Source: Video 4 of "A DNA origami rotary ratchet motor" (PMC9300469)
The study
The authors build a nanoscale device from DNA, with no cells involved. A pedestal carrying a triangular platform with three obstacles is fixed to a glass coverslip, and a 550 nm rotor arm is attached at a pivot. They film single devices by TIRF microscopy with an alternating (AC) electric field off or on.

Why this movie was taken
It follows one device while a four-electrode setup turns the axis of the AC field from 0° to 180° in 5° steps, one every 1.6 s. Left: raw fluorescence of dyes at the rotor arm tip; yellow cross, tracked tip position; the label reads "off" when the field is off. Right: cumulative angular displacement (degrees) against frame number; dashed lines, field axis updates. Unless otherwise specified the field is a 5 Hz, 20 V square wave. Recorded at 250 frames per second, 16,000 frames, 64 s; the caption says every second frame was exported. No scale bar. The caption calls this the blue trace of a figure, but the plotted line is black.

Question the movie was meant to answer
How, if at all, does the rotor arm's movement relate to the orientation of the field axis?

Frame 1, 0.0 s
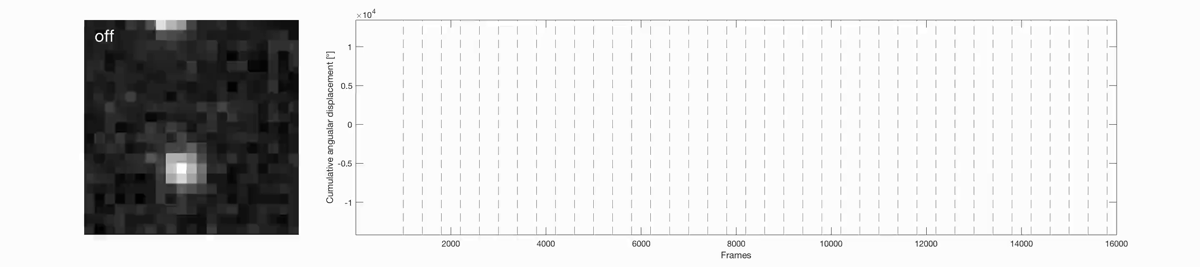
The system is a single machine made only of DNA. A pedestal fixed to the glass holds a triangular platform, and a 550 nm rotor arm turns on its pivot. Three obstacles on the platform should hinder the arm, making angular energy wells separated by barriers. Water molecules supply the driving noise: with no field, thermal kicks should make the arm jiggle in a well and occasionally hop over a barrier in either direction, with no net rotation.

DNA is highly negatively charged, so a field pulls on the long arm. An AC field reverses every half-cycle and defines an axis but no sense of rotation. Sustained turning would need the field to act together with the device's own energy wells. The wells need not be lopsided themselves: in a related DNA rotor, a two-well landscape lying at an angle to the field axis was enough (PMC11066961). Stepping the axis through 180° tests this, since an axis at 180° is equivalent to one at 0°.

The field is now off. The dyes at the arm tip form one compact spot, so the tip stayed within a small arc during this 4 ms exposure, compatible with the arm resting in a well. No displacement is plotted yet, so one frame cannot show whether the arm is hopping or stuck. The signal at the field's edge is probably a neighbouring device.

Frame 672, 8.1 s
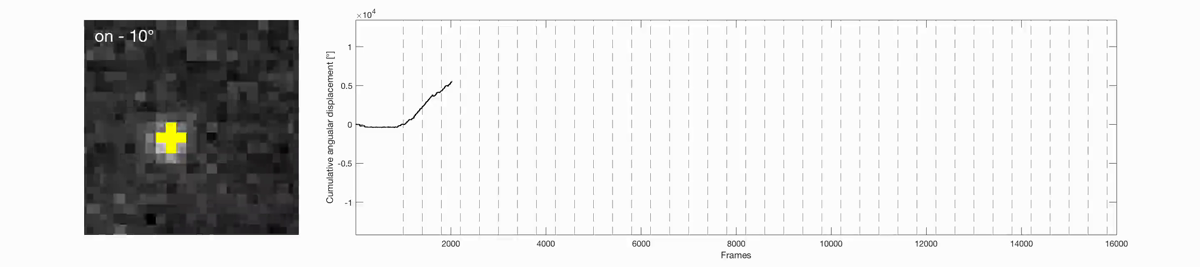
The AC field turns the rotor arm into a directional motor. During the 4 s with no field, the arm only diffused: within the first second it went round about once, taking the displacement to roughly −330°, then kept to one sector of the platform for about two seconds, as if held in a well, before wandering back toward zero. Once the field came on, the displacement climbed to about 5,500° in the next 4 s, roughly 15 net turns in one sense. At 5.4 s the tip spot is smeared, consistent with the arm sweeping during the exposure.

The axis has moved only 10°, so the arm is not simply following its rotation. Around 5–6 s it made close to 5 turns per second, about one per cycle of the 5 Hz drive; brief slowdowns during the 5° step brought the average down to nearly 4. Probably the reversing field tilts the arm's energy wells first one way and then the other, each time lowering the barrier on the same rotational side, with the occasional cycle missed. The speed recovered to about 4 turns per second at 10°, so orientation dependence is not yet established.

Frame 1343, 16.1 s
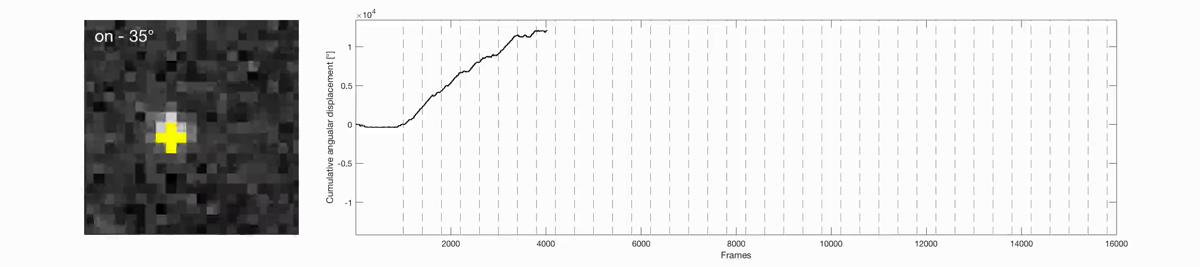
The rotor arm is losing its directional bias although the field still drives it. Up to about 13.4 s it gained roughly 5,800°, some 16 turns at about 3 turns per second. Short pauses interrupted the climb, which was brisk again at 25°, at about 4 turns per second. Around the change to 30° net turning almost stopped: the displacement flattened, dipped slightly, rose by about two turns, then levelled near 12,000° at 35°.

The arm is not jammed, since the trace wavers both ways and the tip keeps changing sides of the pivot in the last second, for example within about 0.1 s just after 15 s and again just before 16.1 s. More likely the reversing field now tilts the device's fixed energy landscape so that forward and backward barrier crossings nearly balance, and the arm swings or hops without accumulating turns. The earlier pauses show that speed also varies at a fixed axis, so bad luck over a few cycles remains possible. If orientation sets the bias, further stepping could reverse the rotation.

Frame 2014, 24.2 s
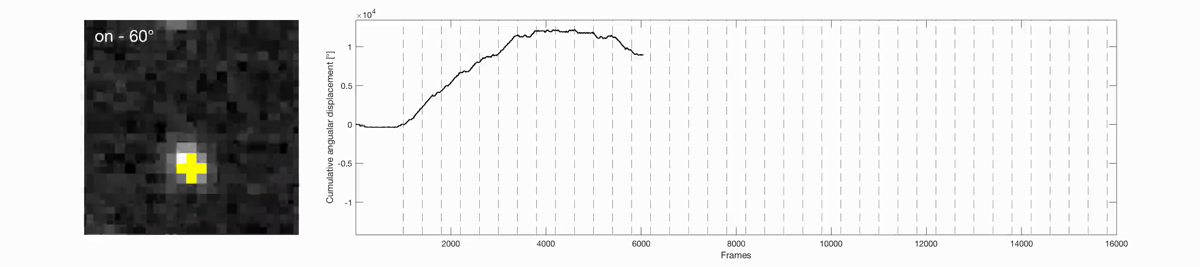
The device has switched its direction of rotation, although the field's strength, frequency and sense of stepping have not changed. From 35° to 45° the arm stayed near stall, its displacement wavering around 12,000°. It then slipped back a turn or two near 50° and partly recovered. At 55° it ran steadily backward, losing roughly 1,900° in that one step, about 3 turns per second and close to its earlier forward speed. At 60° the fall has slowed to about 9,000°, perhaps another brief pause.

The tip turned up on several sides of the pivot during the stall and reversal, so a lasting snag on an obstacle is now unlikely. More likely, rotating the axis changed which barriers the alternating tilt lowers: near 35–45° forward and backward crossings balanced, and beyond about 50° backward ones won. The axis keeps advancing the same way, so it sets the bias rather than dragging the arm along. One reversal cannot yet exclude slow drift in the device.

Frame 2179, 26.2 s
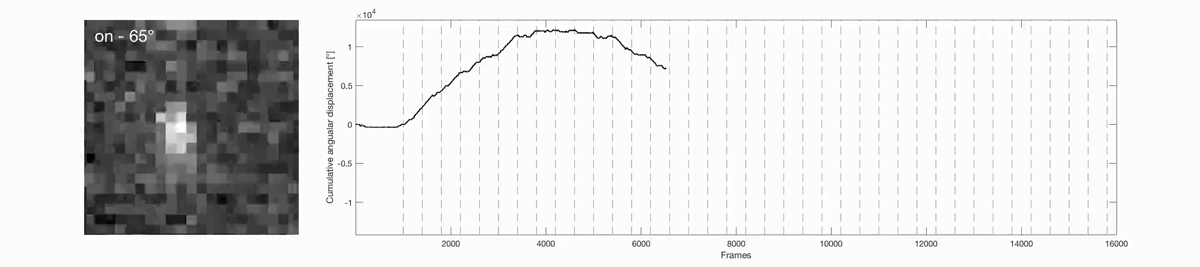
The device keeps turning backward, in bursts separated by pauses. The slowdown at 60° was brief: the displacement hovered near 9,000° until about 24.5 s. It then fell through the change to 65° to roughly 7,600° by 25.5 s, some four turns in about a second, before nearly flattening and dipping again to just above 7,000°. Over the whole interval the arm lost about five turns, averaging roughly 2.5 per second.

The tip lay on opposite sides of the pivot at 25.5 and 25.8 s although the trace barely changed, so this pause was not a stuck arm. The arm probably swung across under the field without completing net turns, as expected when thermally assisted barrier crossings sometimes cancel. At 26.2 s the tip spot is stretched and has no tracked position, consistent with the arm sweeping within one exposure. Backward bias now spans several axis steps, favouring orientation control, though slow drift remains possible.

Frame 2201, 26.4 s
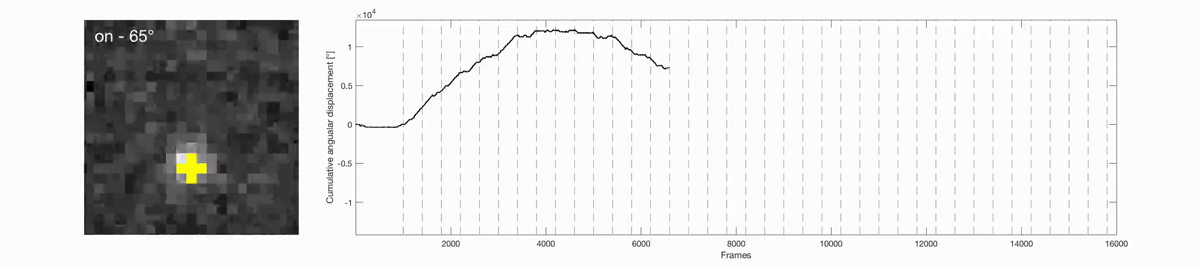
The arm makes no clear net progress over about 0.2 s, roughly one cycle of the 5 Hz field, so the backward run has paused again. The displacement stays just above 7,000°, with at most a slight upturn, less than one turn and too small to call a reversal. The tip shifts between the three sampled moments but stays on one side of the pivot, within an arc of roughly 60°. These moments lie about half a cycle apart, so a regular swing should have put the tip on the far side in one of them. The arm therefore probably lingered in one well while the field reversed. The stretched signal at 26.2 s fits jiggling within that well as well as a short sweep.

Probably the field still tilts the landscape each half-cycle, but in this cycle the arm did not clear a barrier. The 65° step, now ending, still leaves the arm some three to four turns further back, so one idle cycle does not weaken the case for orientation-dependent bias.

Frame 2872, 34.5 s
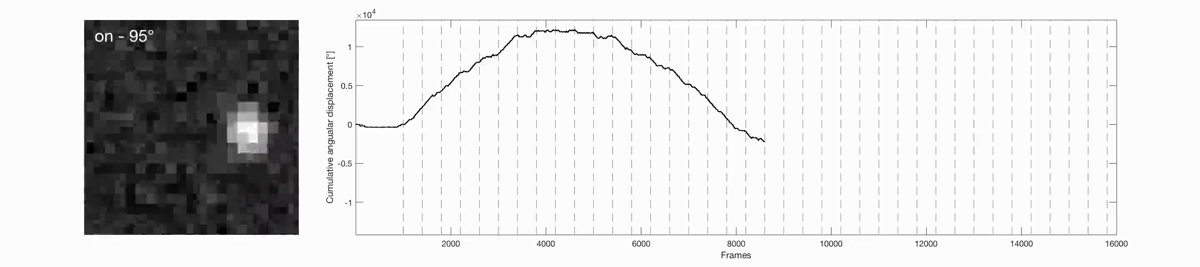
The rotor arm resumes its backward run and sustains it, fully undoing its earlier forward turns. As the axis steps from 70° to 95°, the displacement falls from just above 7,000° to about −2,300°, roughly 26 turns in 8 s. In its fastest seconds, at 70°, at 80° and early in the 85° step, the arm makes nearly 5 turns per second, matching its best forward speed and close to one turn per cycle of the 5 Hz drive, with a brief slowdown around 75°. It crosses zero near 31.8 s, then slows to about 2 turns per second or less around 90°. The tip lies on the same side at 33.2 and 34.5 s, but the trace falls by about two turns between them, so the arm is still turning.

Similar speeds in both directions suggest that the field powers the motor equally well either way, while its axis relative to the platform probably decides which crossings win. The late slowing could mean this bias is fading, or just another pause. If orientation alone sets the bias, forward turning should return before 180°; slow drift would not require that.

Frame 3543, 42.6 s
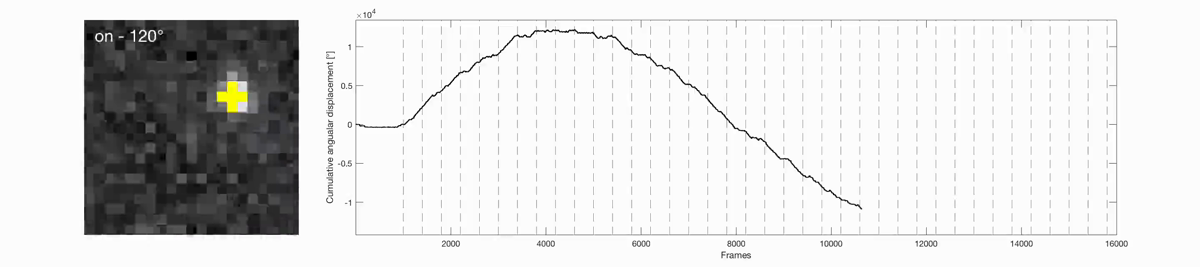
The arm's backward bias has held, so the slowing near 90° was a pause rather than the bias fading. Between 95° and 120° the displacement falls from about −2,300° to nearly −11,000°, roughly 24 turns at 3 per second. The fastest stretches come at 95° and again later in the 100° step, each nearly 5 turns per second, so the arm then completes about one turn per 5 Hz field cycle. Short stalls follow early in the 100° step and during the 105° step, and from about 40 s the arm slows to just over 2 turns per second.

The tip keeps appearing on different sides of the pivot, so the arm is still sweeping the platform. Probably the alternating tilt still favours backward crossings, but less reliably as the axis moves on. Forward turning stalled around 35–45°; if the bias varies smoothly and repeats every 180°, another stall might come near 130°. The present slowing fits that, but earlier slowdowns proved temporary, and only a second reversal would argue strongly against slow drift.

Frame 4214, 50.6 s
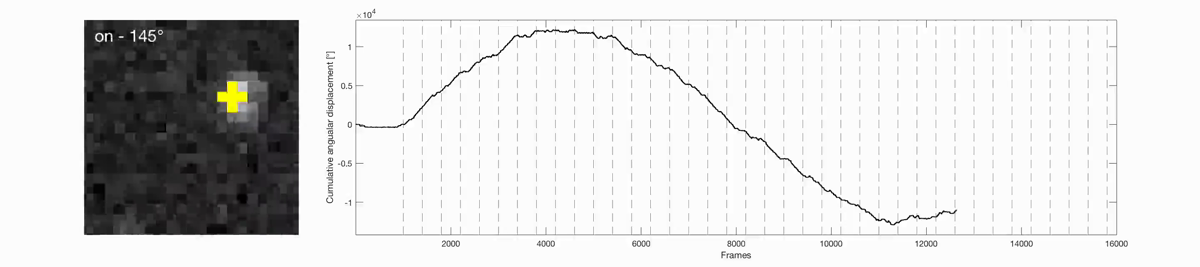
The device is changing its direction of rotation a second time. The arm finished the 120° step still turning backward at roughly 2.5 turns per second, then slowed at 125° and bottomed out near −12,800° at about 45 s. At 130° it gained about three turns forward, wavered without clear progress through 135°, and crept forward again at 140°, reaching about −11,100°. That is some five net turns in over 5 s, far below its earlier forward speed. The tip still appears on different sides of the pivot, so this slow phase is not a jam.

The turnaround lies roughly 90° from the 35–45° stall, where a bias repeating every 180° could be expected to vanish. A steady one-way drift would not readily explain this return. Probably forward and backward crossings nearly balance here, with forward ones starting to win; the gain is still modest, so faster forward turning toward 180° would confirm it.

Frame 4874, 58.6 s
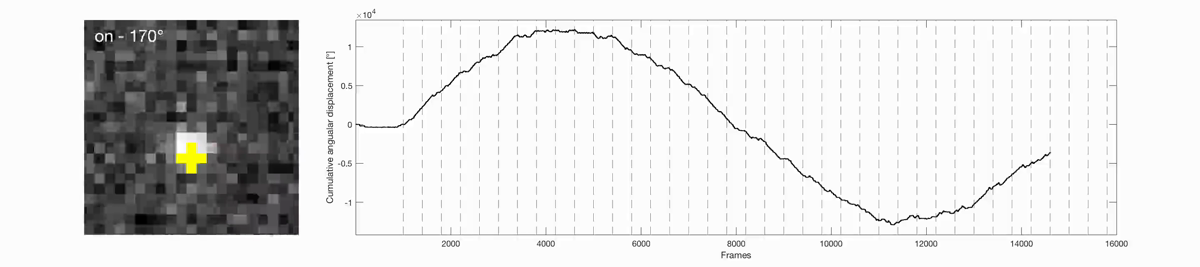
The device has settled back into sustained forward turning, so the second reversal is now clear. After creeping through most of the 145° step, the arm sped up around the change to 150° and gained about 2,100° in little over a second, more than 4 turns per second and close to one turn per field cycle. Short slowdowns around 155° and late in the 160° step, where the arm slipped back by about half a turn, interrupted the climb, but the displacement still rose from about −11,000° to −3,500° in 8 s, roughly 21 net turns. The tip continues to appear on opposite sides of the pivot.

This is the forward recovery expected if the bias repeats every 180°, and a steady one-way drift would not predict it. The axis orientation relative to the fixed platform therefore probably decides which barrier crossings win, giving direction as well as average speed. The pauses recur in both directions, as expected of a thermally noisy motor that sometimes misses a turn. The arm should keep turning forward at 180°, the equivalent of 0°.

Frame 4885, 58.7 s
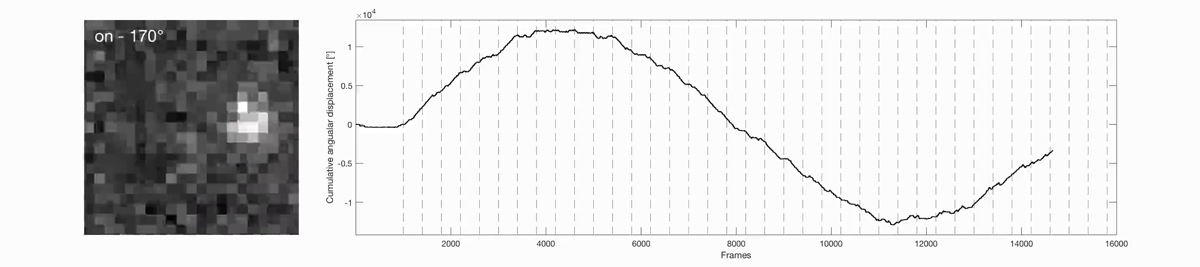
The rotor arm is still being driven forward, now resolved within part of a single field cycle. In about 0.2 s, no more than about one period of the 5 Hz drive, the displacement edges up by about 200°, less than one full turn. Over the same time the tip appears on one side of the platform, then about 120° round, then about 80° further on. Read in the forward sense, these steps add up to about 200°, matching the displacement, so they fit a continuous forward sweep, although the arm's path between them is not shown. In the last exposure the tip signal is spread out and has no tracked position, so the arm was probably moving or jiggling during those 4 ms.

Probably each field half-cycle pushes the arm quickly over a barrier, and the angle between the 170° axis and the platform's wells makes the forward route easier. A gain this small cannot test that alone, but it continues the forward run and gives no sign of a stall.

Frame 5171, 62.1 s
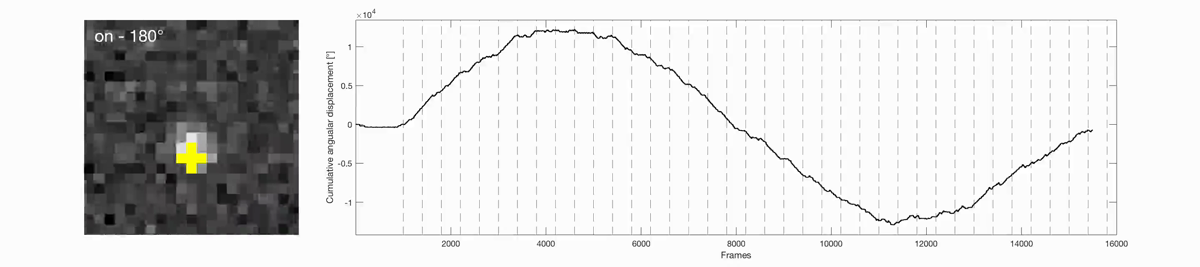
The arm keeps turning forward, in bursts, and the axis has now reached 180°, equivalent to its starting orientation. It gains about 2,700° in 3.4 s, some seven to eight turns at just over 2 per second. The climb eases late in the 170° step, picks up at 175°, then slows from about 61 s to roughly one turn in the last second. The tip still turns up on different sides of the pivot, so this is probably another pause. Only about half a second of the 180° step has passed, too little to compare its speed with that at 0°.

The displacement is back near −700°, so about 25,000° of backward turning has nearly cancelled the forward turning before and after it. This device therefore shows little net preference for either sense when all axes are sampled, which argues against a landscape that is itself strongly one-handed. The tip has favoured two nearly opposite sectors of the platform, and these have stayed put while the axis turned. Probably they are two wells fixed to the platform, and the angle between them and the axis selects which way the alternating push is rectified.

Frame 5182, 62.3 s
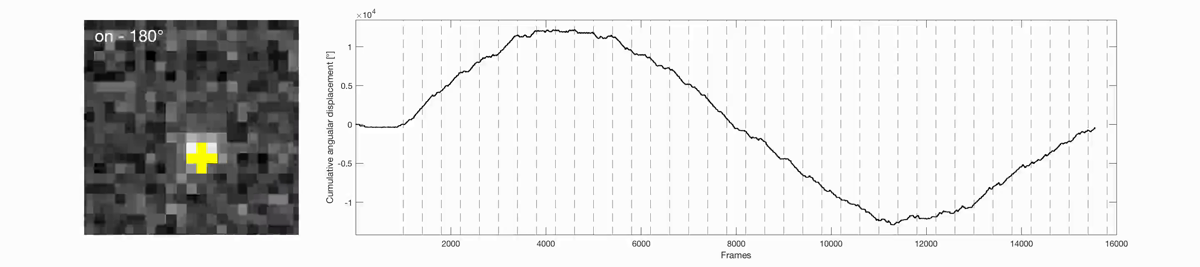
The rotor arm completes roughly one forward turn in about one cycle of the 5 Hz field, so the slowing just before was a pause, as suspected. The tip starts on one side of the pivot, lies nearly opposite about 0.1 s later, then returns close to its starting side. The positions alone would also fit a back-and-forth swing, but that should leave the displacement unchanged; instead it rises by roughly 300–400°, from near −700° to about −400°.

Probably one field half-cycle pushes the arm over half the platform, and when the field reverses, the barrier ahead is lowered more than the barrier behind, so it is easier to go on round than to retrace its path. That can happen even if the wells are symmetric, as long as the axis lies at an angle to them (PMC11066961). That would be how an axis with no sense of rotation yields a directed turn. Forward turning at 180° matches the sense seen at 0°, as a bias repeating every 180° requires, though a single turn is too little to compare speeds.

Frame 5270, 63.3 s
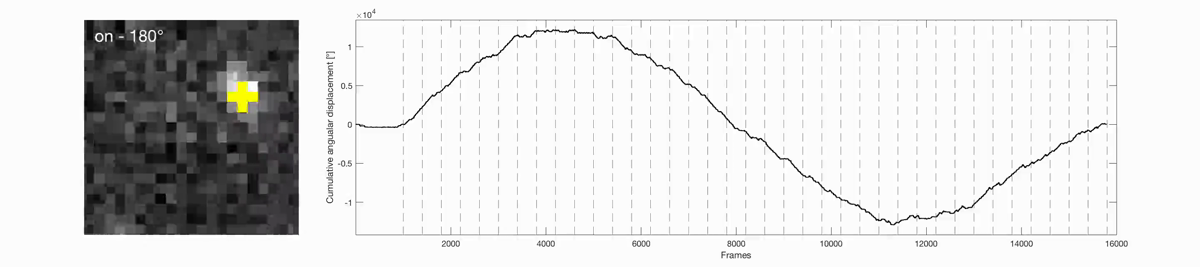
The rotor arm makes a little over one more turn and then stops advancing at 180°, gaining roughly 500° in a second. For the first half second the tip keeps changing sides and the trace rises past zero; from about 62.8 s the trace is flat and the tip stays in one sector of the platform. Samples over this last half second fall about half a 5 Hz cycle apart, so a regular swing should have put the tip opposite in every other one. The arm therefore probably lingered in one well for about two cycles, failing to clear a barrier.

Forward turning at 180° is thus the same sense as at 0°, but slower so far, roughly 1–2 turns per second against nearly 4 early on. Pauses at fixed axes make one step a weak test of speed. A changed landscape, or a weaker response after a minute of driving, is possible. Direction, reversed twice about 90° apart, remains the firmer evidence that axis orientation sets the bias.

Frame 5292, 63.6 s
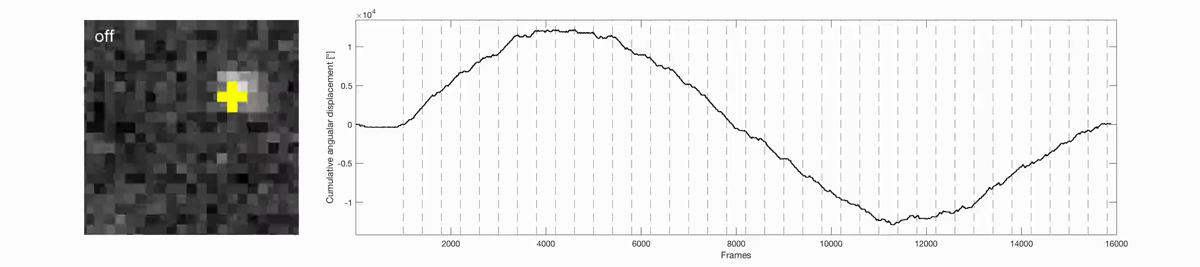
The field has just gone off, leaving the rotor arm with only thermal motion, and it settles where it was rather than coasting or unwinding. Over the 0.2–0.3 s after switch-off, the tip stays in the same small sector and the displacement stays flat near zero. At this scale water drag overwhelms inertia, so turning should stop almost at once when the drive is removed. The small shifts in tip position are compatible with jiggling in one well, but are no larger than tracking noise.

The arm was already lingering here before switch-off, so its stillness cannot be credited to the missing field alone. It does resemble the nearly flat stretch before the field first came on, which supports the field as the power source for net rotation. Ending near zero probably reflects forward and backward runs that happened to cancel, since nothing suggests a restoring spring. The direction reversals still point to axis orientation as what sets the bias.

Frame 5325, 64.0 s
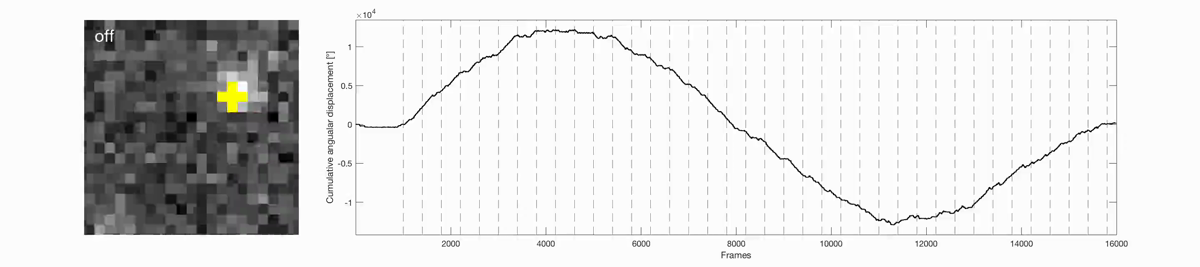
With the field still off, the rotor arm wanders by thermal motion without accumulating turns. Between 63.7 and 63.9 s the tip moves along an arc of very roughly 60° around the pivot, then returns by 64.0 s to about where it was at 63.6 s. The displacement stays near zero, within a fraction of a turn. This excursion exceeds tracking noise, so the arm is not rigidly stuck, and the lingering before switch-off was probably a missed barrier crossing rather than a permanent snag. The arm probably explored one broad well between obstacles, though a brief hop into a neighbouring well and back would look similar.

Undriven, the device shows free motion with no lasting direction; driven, it turned forward, backward, then forward again as the axis advanced. Thermal noise and obstacles alone therefore gave no sustained rotation here: the field powers it, and the axis orientation relative to the platform probably sets its direction and average speed. Repeat sweeps on other devices would test this.

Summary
The device is a DNA-only motor: water supplies thermal kicks, the platform probably makes angular energy wells, and the AC field pulls on the charged arm. For the first 4 s, field off, the arm wandered by about one turn and back, with no lasting bias. Once driven, it turned forward (rising displacement, apparently clockwise) at up to about 5 turns per second, gaining some 33 turns by about 15 s. Net turning nearly stalled at 30–50° (about 13.6–21.6 s), while the tip still changed sides. From 55° (21.6 s) the arm ran backward, losing some 67 turns in all from 50° to the low point at about 45 s, at 125°. It crept forward through 130–145°, then ran forward from about 52 s, slowing at 180°. After switch-off near 63.2 s, it neither coasted nor unwound, and its tip explored an arc of about 60°. The alternating push probably tilts wells fixed to the platform, letting the axis choose which barrier crossings win.

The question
The arm's direction and average speed depend on the field axis, but the arm does not follow the axis round: the axis turned half a turn one way while the arm made dozens of turns both ways. Average speed per step roughly follows the cosine of twice the axis angle: about 3.4 turns per second forward near 0° and 180°, similarly fast backward near 90°, and zero near 41° and 131°. The field-off periods, without lasting rotation, show that the field powers it. Time-dependent change is an unlikely cause: another device in the study, driven without axis steps, kept one direction for about 30 s, and a second device swept the same way also reversed twice, with nearly the opposite sense at each axis. So the axis relative to each device probably matters, not the axis in the laboratory. The mechanism is only partly answered, because energy barriers are not seen directly.

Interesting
1. The fastest runs reached nearly 5 turns per second both ways, matching but not clearly exceeding the 5 Hz drive. The arm probably makes at most one turn per cycle, with occasional misses, as in a related DNA rotor (PMC11066961). In another device of the study, stepped through frequencies, net turning was about 2.5 turns per second at 10 Hz and 1.8 at 5 Hz, but almost absent at 100 Hz and 1 Hz, so the drive must be neither too fast nor too slow. Fairly sure of the limit; count turns cycle by cycle at several frequencies.

2. The tip favoured two nearly opposite sectors that stayed put while the axis turned, most clearly from 100° on, and it rested in the same two sectors with the field off. They are probably two wells fixed to the platform. Forward and backward turning nearly cancelled over the sweep, so the landscape need not be one-handed: in a related rotor without designed obstacles, the angle between two wells and the axis sets the direction, with no bias when they align (PMC11066961). Moderately sure; map wells and speed for many devices, with obstacles altered or removed.

3. Pauses interrupted turning at fixed axes, and the tip stayed in one sector for about two cycles from 62.8 s. That the arm sometimes misses crossings is fairly likely; whether one well is deeper, or DNA sticks briefly, is a guess. Map tip angles during pauses from all frames, then vary voltage, temperature and salt. Returning to 0° after long driving would test whether the slower turning at 180° reflects wear.

